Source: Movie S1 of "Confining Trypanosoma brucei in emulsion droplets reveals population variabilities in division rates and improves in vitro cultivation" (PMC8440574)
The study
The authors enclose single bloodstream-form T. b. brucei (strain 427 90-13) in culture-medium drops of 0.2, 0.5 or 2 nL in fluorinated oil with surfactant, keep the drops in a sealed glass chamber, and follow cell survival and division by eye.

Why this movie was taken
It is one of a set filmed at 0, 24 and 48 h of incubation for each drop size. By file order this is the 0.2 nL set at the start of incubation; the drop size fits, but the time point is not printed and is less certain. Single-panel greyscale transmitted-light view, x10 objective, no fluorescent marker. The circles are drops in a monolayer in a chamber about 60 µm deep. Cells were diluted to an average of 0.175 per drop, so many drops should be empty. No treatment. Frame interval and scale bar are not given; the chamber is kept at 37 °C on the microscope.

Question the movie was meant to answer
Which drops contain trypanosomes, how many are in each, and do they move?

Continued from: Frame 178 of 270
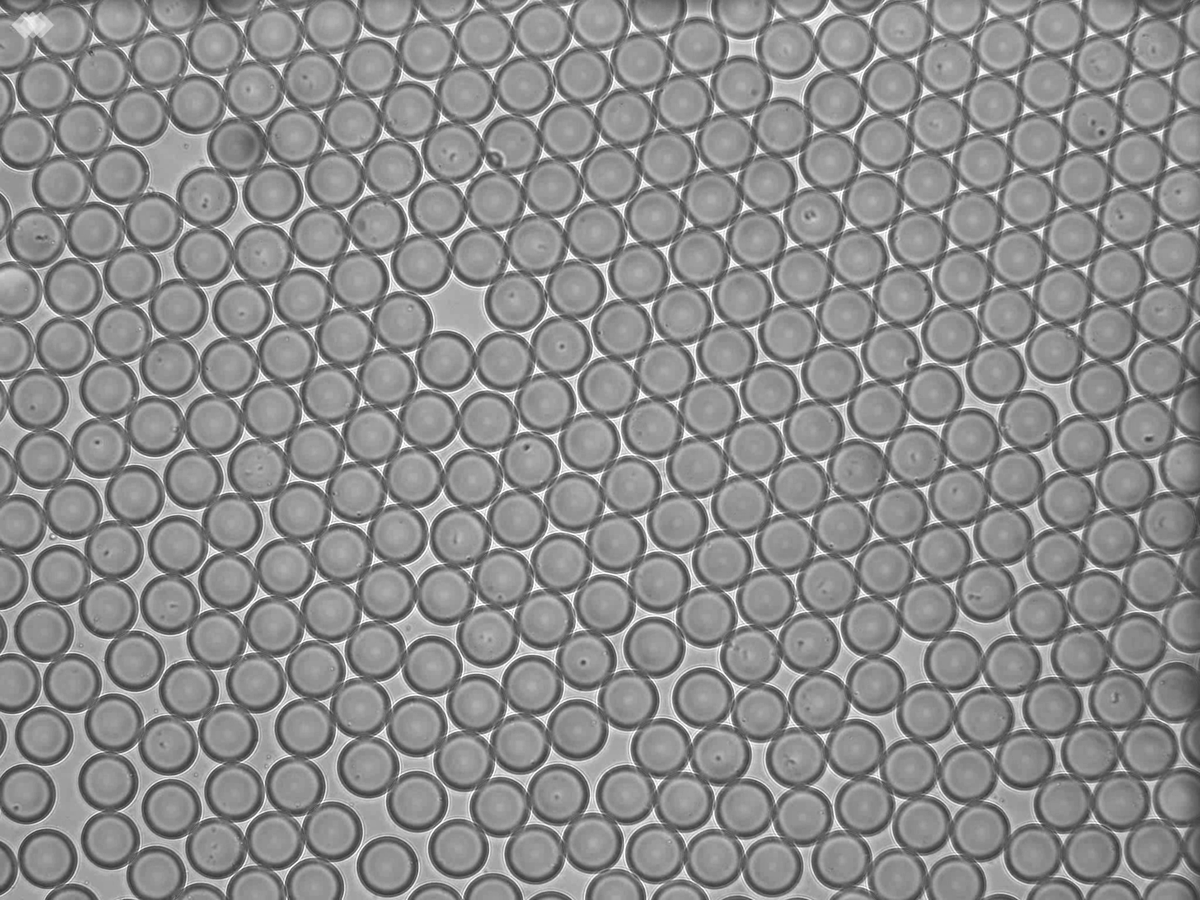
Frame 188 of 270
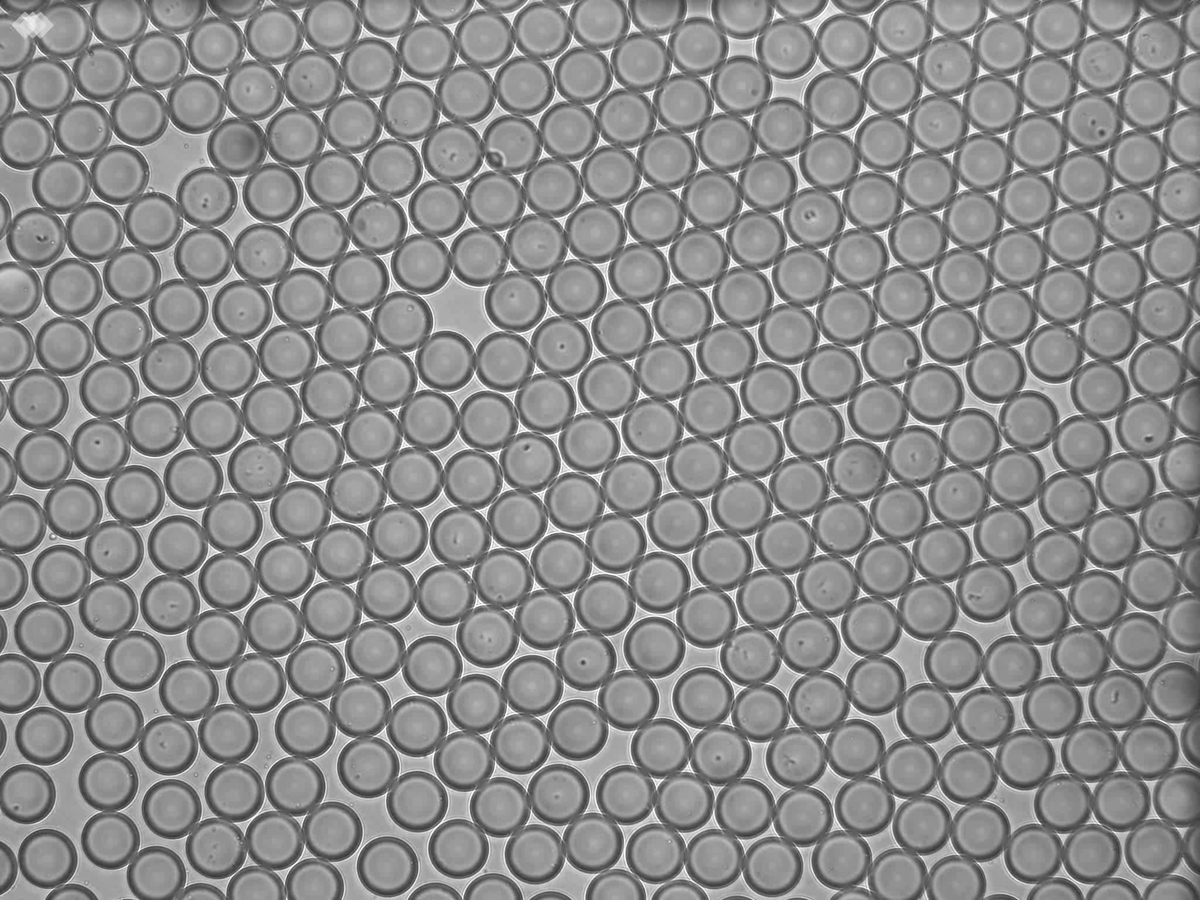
The trypanosome by the left edge bends sharply in place, from a nearly flat outline to a deep V, and the one in the lower-right drop straightens from a J into an upright rod. Both stay at their sites while the drops hold still, so both cells are still beating. In the central drops, the dark dots and the faint elongated marks keep their positions and outlines.

The steady positions make occupancy easier to judge. With random loading at 0.175 cells per drop, only about 1.4% of drops should hold two or more cells, or roughly four or five among the 300 or so in view. Noticeably more than that, perhaps 15 to 20, contain paired or multiple marks. Earlier division is the likeliest cause: in companion films of the same drops, many that held one cell later held two or three. Some pairs could still be one bent cell or a cell beside debris. I see no division or transfer between drops here.

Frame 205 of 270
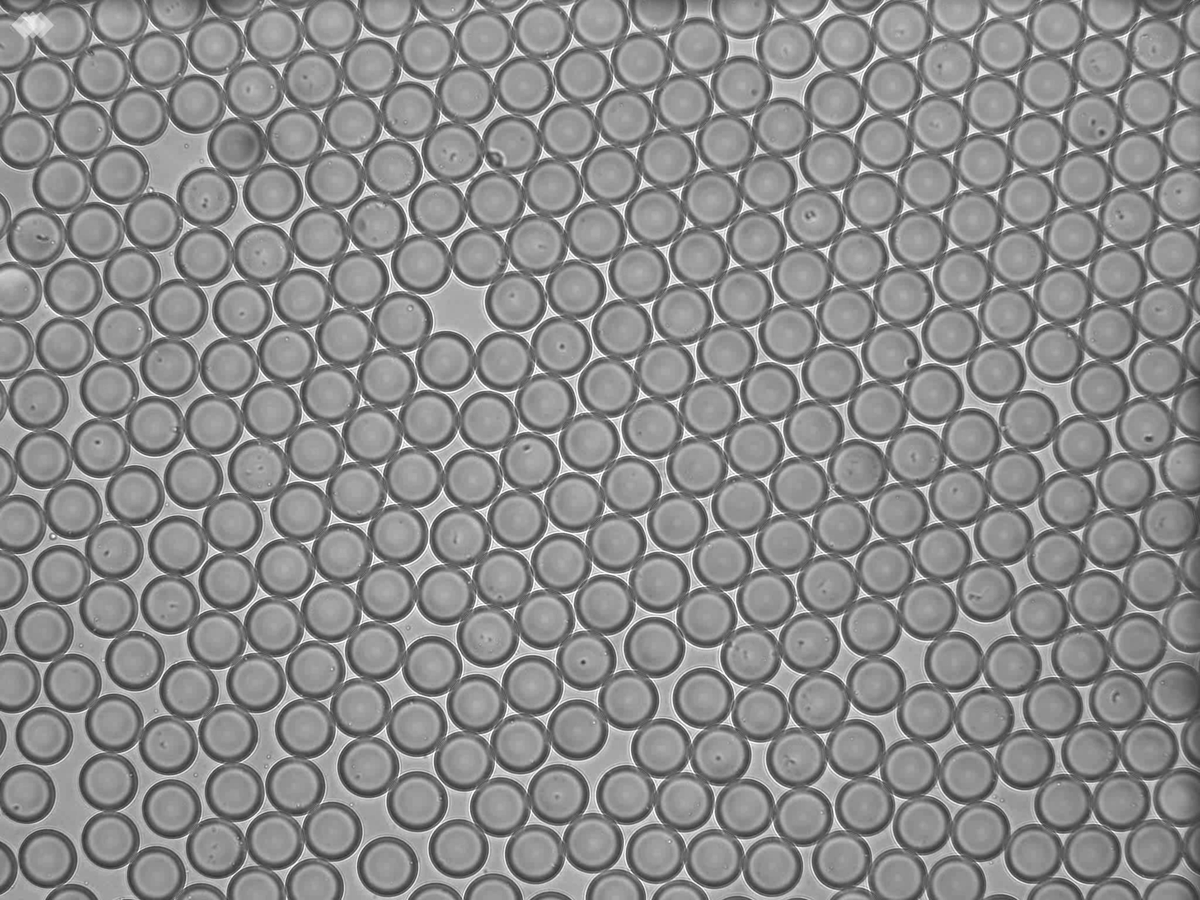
The trypanosomes in three drops bend in place, with no swimming, division or transfer between drops. In the left-edge drop the V opens into a slanted, drawn-out body. In the lower-right drop the upright rod curls into a C. In a central drop, a small dark comma near the upper edge tips to a flatter outline while its centre stays fixed. A live cell seen nearly end-on could look like this if its flagellum rocked the body, since a small tilt changes the visible length more than the position. The same comma also tilted earlier, before the focus began to shift, so this is probably a fourth live drop, though weakly active.

The round dot in a drop just above it keeps the same size and shape, as expected of a rounded dead cell or debris, although a cell held end-on is not excluded. The cell near the right edge changes little in this interval.

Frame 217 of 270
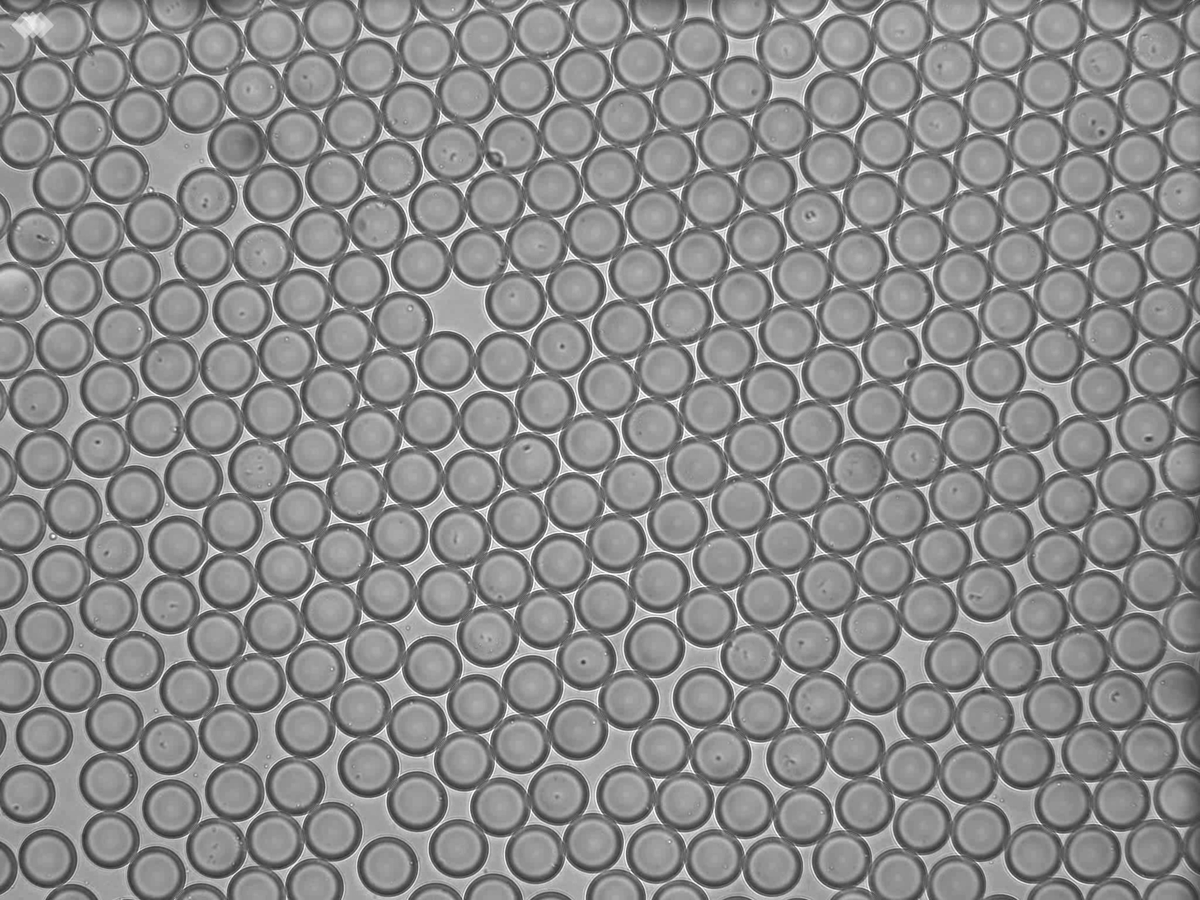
The trypanosome in the lower-right drop curls further, tightening its C, while the one by the left edge keeps a slanted, drawn-out posture with only a small change in its bend. No cell swims, divides or changes drops. In the lower-left drops, the compact dots and the faint streak beside one of them hold their positions and outlines.

Settling may explain part of this stillness. Trypanosomes are slightly denser than medium, so weakly propelled cells probably sink onto the drop floor, as would dead cells and debris. The floor should curve up toward the rim and guide settled cells inward, but these drops are only a little wider than the chamber is deep and may be slightly flattened, so a cell could also rest off-centre. In a companion film where most cells moved, many lay near the rim, whereas here many quiet marks lie nearer the centre. That fits cells that have stopped swimming and settled, but position alone cannot reveal viability.

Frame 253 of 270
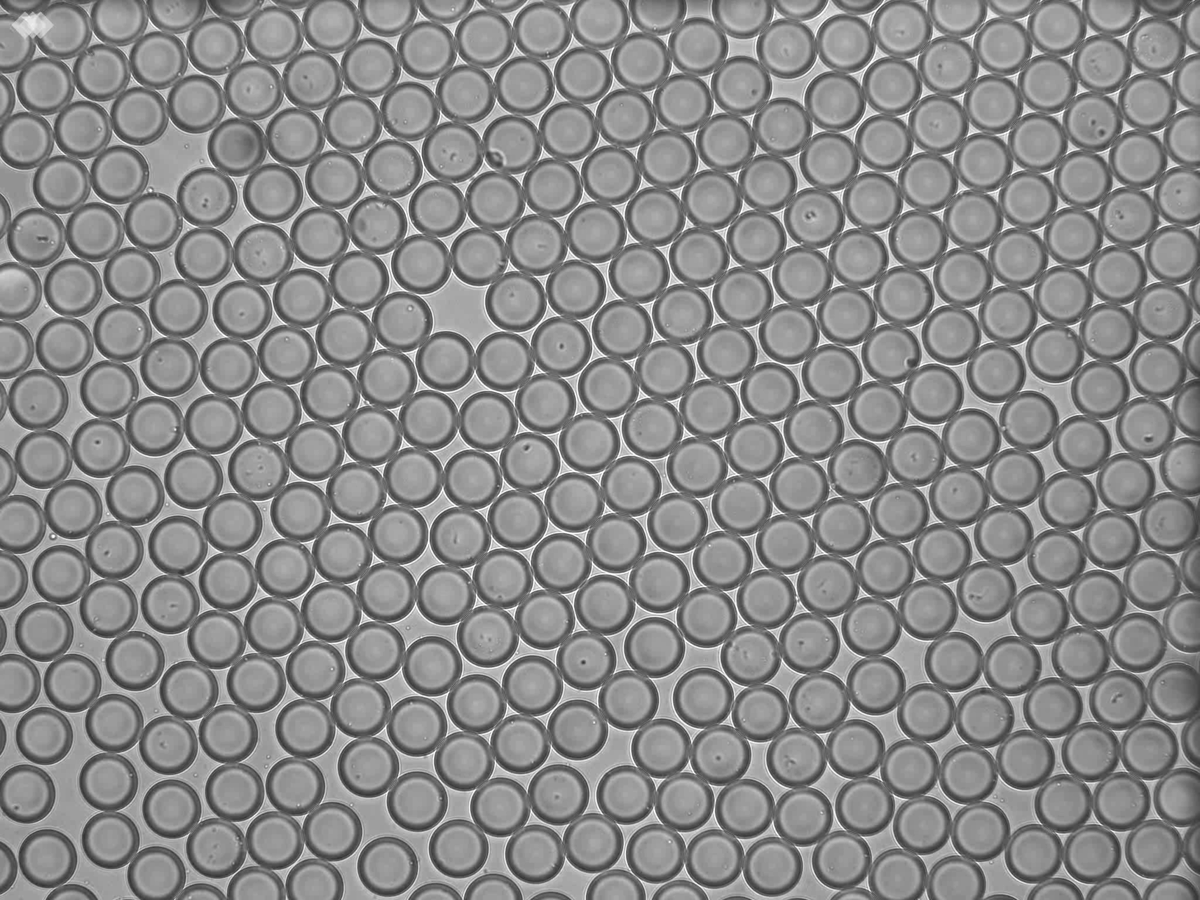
The trypanosomes in the active drops remain at their sites and still do not swim across. In the left-edge drop, the slanted body arches and then levels into a flat, nearly continuous mark. In the lower-right drop the tight C opens into a hooked, drawn-out curve. The comma in the central drop tips back to a compact shape. These probably reflect further flexing or rolling of live cells. In the lower-left drops, the compact dots and the faint streak beside one of them keep their positions, changing only in sharpness as the focus moves. I see no division or transfer between drops.

Beating that continues without travel still costs ATP. In other work, bloodstream forms make it mainly by glycolysis and pass surplus electrons to oxygen through a mitochondrial alternative oxidase. Glucose is the likelier limit in a sealed drop: slender forms die quickly as glucose falls [PMC6211221], while lower oxygen did not change their motility in one study [PMC3499580]. Fluorinated oil also dissolves oxygen well. This movie measures neither, so it cannot show which limits the quiet cells.

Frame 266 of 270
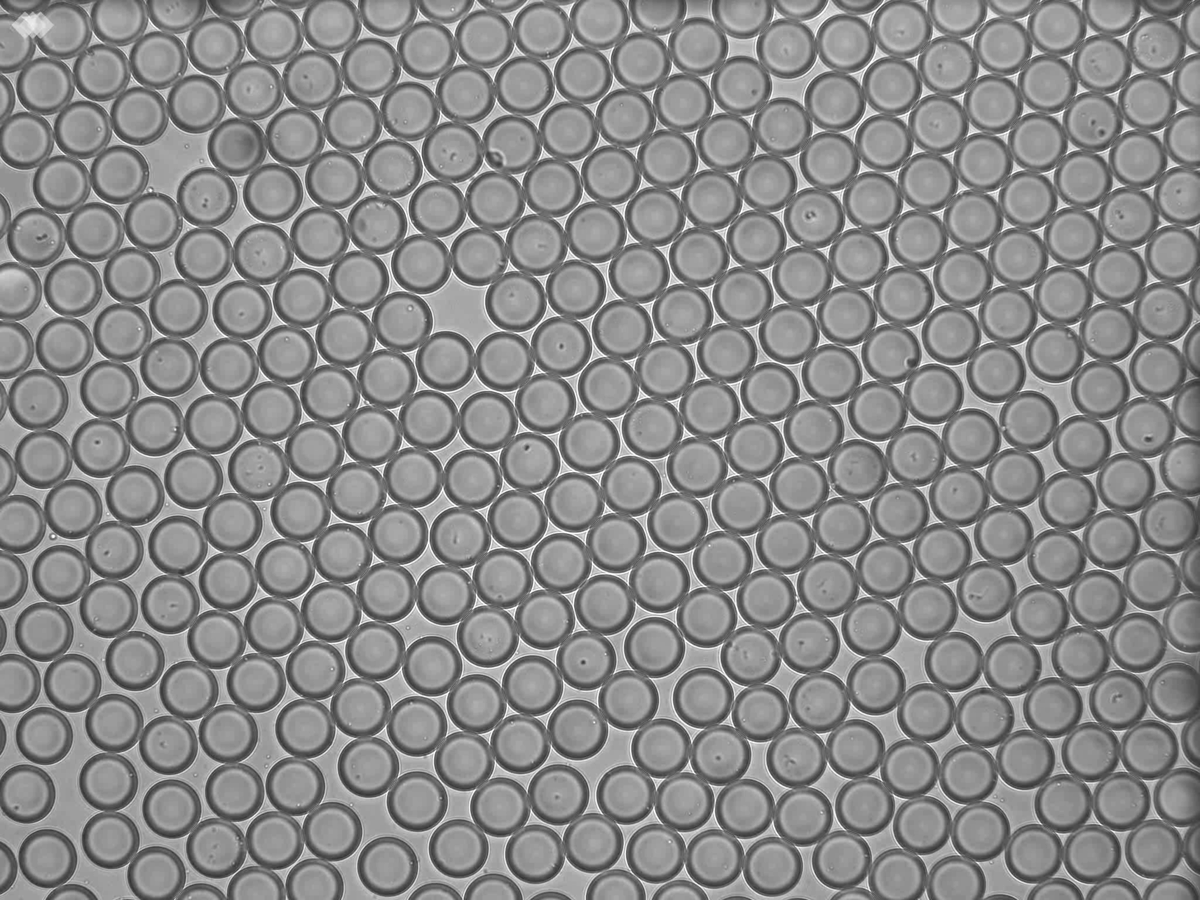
The trypanosome or trypanosomes in the left-edge drop flex or roll again: the flat, nearly continuous mark becomes a slanted, two-part outline at the same site. The lobes have recombined and separated repeatedly without moving steadily apart, which fits a beating body better than dividing daughters, although two close cells remain possible.

The cell in the lower-right drop bends from a slanted curve into a sharper hook, and the compact cell near the right edge shifts slightly in outline. Focus is steady now, so these changes belong to the cells. Both turned or bent clearly earlier, so they are live cells, though the right-edge one is now nearly quiet.

The other dots and marks hold still, and I see no division or transfer between drops. So near its end the movie still shows motility in at least two drops, but no sustained swimming. Confirming death in the quiet drops would need a longer recording or a vital dye.

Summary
Each sealed drop is a small closed culture, and a minority hold bloodstream-form *T. brucei*. From other work, a dynein-driven flagellum attached along the cell bends and rotates the body, powered mainly by glycolysis, while a microtubule corset keeps the cell stiff but elastic. The oil boundary confines the cells, and no mark visibly crosses into another drop.

Three drops hold clearly active cells and a fourth probably does. The left-edge cell changes posture from the first frames to the last, including a U at frame 109 and a V at 188. The lower-right cell stacks, hooks, straightens and curls throughout (frames 37, 73, 178, 188, 217 and 253). The right-edge cell swings to an oblique angle between frames 37 and 73, then quietens. A comma in a central drop rocks slightly. All stay at their sites. The focus shifts between about frames 113 and 240, but the bending also occurs before and after it. I saw no sustained swimming or completed division. Elapsed time is unknown.

This is probably the 48 h film, not the start. Among 299 drops matched across the three films of this field, 38 held moving cells in the film with mostly single cells, 37 in the film with two or three cells in many drops, and 4 here. Some moving cells in the first have become still pairs or round dots in the other two, which fixes the order.

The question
The movie answers it partly. About 50–60 of some 300 drops contain internal marks (frame 1), and these remain in place through frame 266. Most marks are cells: of 61 marked drops, 41 hold moving cells in the single-cell film, against 2 of 249 unmarked ones. About 17 drops hold two or more marks, but faint, partly focused cells make counts uncertain. Motility is clear in the left-edge, lower-right and right-edge drops and probable in one central drop. For the rest, loss of earlier movement makes death likely, but stillness alone does not establish it.

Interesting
1. Most cells seem to stop moving after one or two divisions in 0.2 nL. Glucose loss or waste build-up is a likely cause, since two or three cells here already equal 10–15 million per mL. A late-looking 0.5 nL film is also mostly still, whereas a 2 nL film with many cells per drop is vigorous. I am fairly sure of the loss of motility, less sure of death, and unsure of the cause. Glucose and pH sensors with a vital dye in each drop would test it.

2. Three of the four active drops seem to hold a single cell in all three films. Founders that did not divide may have spared their fuel and lasted longer. With four drops, my confidence is low. Following survival time against cell number in hundreds of drops would test it.

3. Active cells bend without travelling, and so do the cells in the single-cell film. Bending in place is therefore not just a sign of decline; the recording may be short, or the cells may tumble in thin medium or be held at the drop surface. Fast imaging with a known frame interval, a focus series and media of different viscosity would separate these.

